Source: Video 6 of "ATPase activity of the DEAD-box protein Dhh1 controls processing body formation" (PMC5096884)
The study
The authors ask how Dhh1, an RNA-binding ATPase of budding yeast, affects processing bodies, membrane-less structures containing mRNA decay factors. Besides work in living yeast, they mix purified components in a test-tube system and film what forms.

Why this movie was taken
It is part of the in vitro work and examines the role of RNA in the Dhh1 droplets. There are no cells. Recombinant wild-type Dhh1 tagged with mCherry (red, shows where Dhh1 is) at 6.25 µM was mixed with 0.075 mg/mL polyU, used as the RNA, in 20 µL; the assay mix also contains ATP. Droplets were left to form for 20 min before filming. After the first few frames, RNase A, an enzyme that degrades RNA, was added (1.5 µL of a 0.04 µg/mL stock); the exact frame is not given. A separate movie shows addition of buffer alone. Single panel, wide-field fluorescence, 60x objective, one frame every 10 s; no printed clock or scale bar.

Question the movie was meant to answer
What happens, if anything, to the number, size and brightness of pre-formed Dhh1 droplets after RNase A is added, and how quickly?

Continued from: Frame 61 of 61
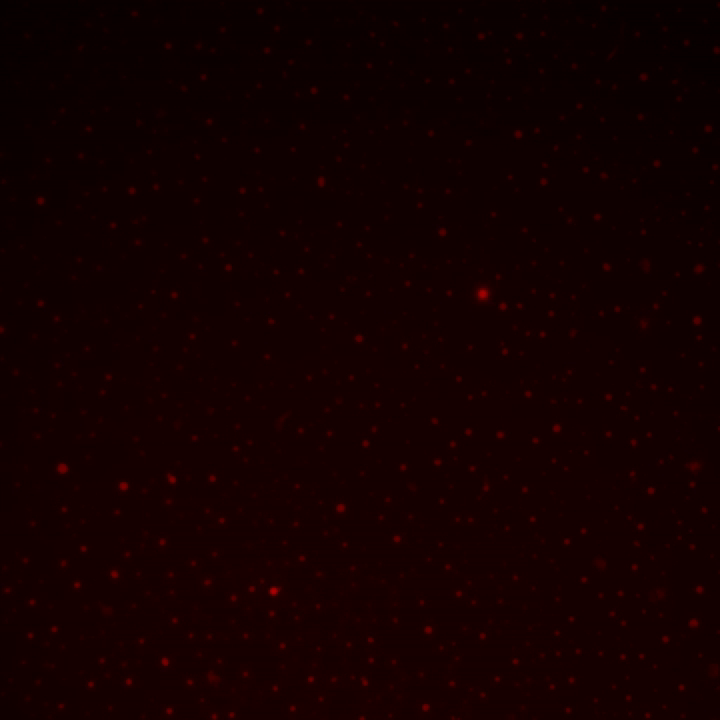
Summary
Dhh1 binds ATP and RNA; one polyU chain can hold many Dhh1 molecules, and weak contacts between them probably link the chains into a liquid phase. At the start, about 2,000 mostly round mCherry-Dhh1 condensates were stable for 30 s, apart from a few fusions of neighbours. By 40 s they dimmed and broadened and neighbours joined, marking the addition; from 50 to 70 s some droplets lifted, a haze rose and lobed clusters rounded. Buffer alone causes the same changes, so these first 30 s mainly report mixing. From 70 s the condensates kept shrinking, whereas buffer-treated ones held their size. Shorter polyU would link fewer Dhh1 molecules and raise the concentration needed for condensation. By 180 s many small condensates were nearly gone and large ones were much narrower; a landing droplet still coalesced at about 150-180 s. Loss then slowed, from a third of the droplet signal per 80 s to 7% by 420-500 s. Small suspended droplets came and went, and bright ones landed at 270 s and around 570-590 s. A remnant of Dhh1 condensates persisted to the end.

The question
Pre-formed condensates fall in number, size and brightness, but do not all dissolve. The addition falls between frames 4 and 5. The immediate drop in droplet signal, about 70% by frame 8, is mostly mixing, since buffer alone gives about 55%. The RNase-specific part is clear from frames 8 to 12 onward. From frame 8 to the end droplet signal falls by a further 80% or more, against about 5% with buffer, and the brightest settled droplets halve in diameter, against a loss of about 5%. Detectable droplets go from about 1,400 to about 800, while with buffer they stay near 1,300. About three quarters of this later loss is over by frame 19, roughly 2.5 min after addition; slow loss continues to about frame 51. Photobleaching explains little, if illumination was the same in both movies. The control is a storage buffer rather than inactive RNase A, and the RNA is unlabelled, so cutting is inferred.

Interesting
1. A remnant resists dissolution, including condensates that stayed in suspension, so glass contact is unlikely to be the whole cause. It may hold uncut, shielded or short polyU, or persist through Dhh1-Dhh1 contacts. The enzyme is only about 0.2 nM, against 36 µM in other work that dissolved such droplets [PMC9156751], so incomplete digestion is a simple explanation. Persistence is clear; the cause is open. Test: label the RNA, titrate RNase A and add a second dose.

2. Late arrivals are about one and a half times as bright as settled droplets of the same diameter. They may be thicker, or may have kept more Dhh1 because they met less RNase A; bleaching is too weak to explain it. Confidence in the difference is good, in its cause low. Test: confocal stacks of settled and suspended droplets, with labelled RNA. Late lobed pairs that do not round up are not good evidence of a stiffer phase, because touching droplets without RNase can also stay separate for minutes.

3. Dim centres appear at about 50-70 s and mostly fill by 120 s. They look like vacuoles opened by RNA cutting, but about as many appear at the same delay after buffer alone. Sudden dilution, trapped solvent or focus height are better explanations. Confidence that they are not RNase-specific is fairly high; whether they are true vacuoles is open. Test: confocal stacks with a dilute-phase dye.

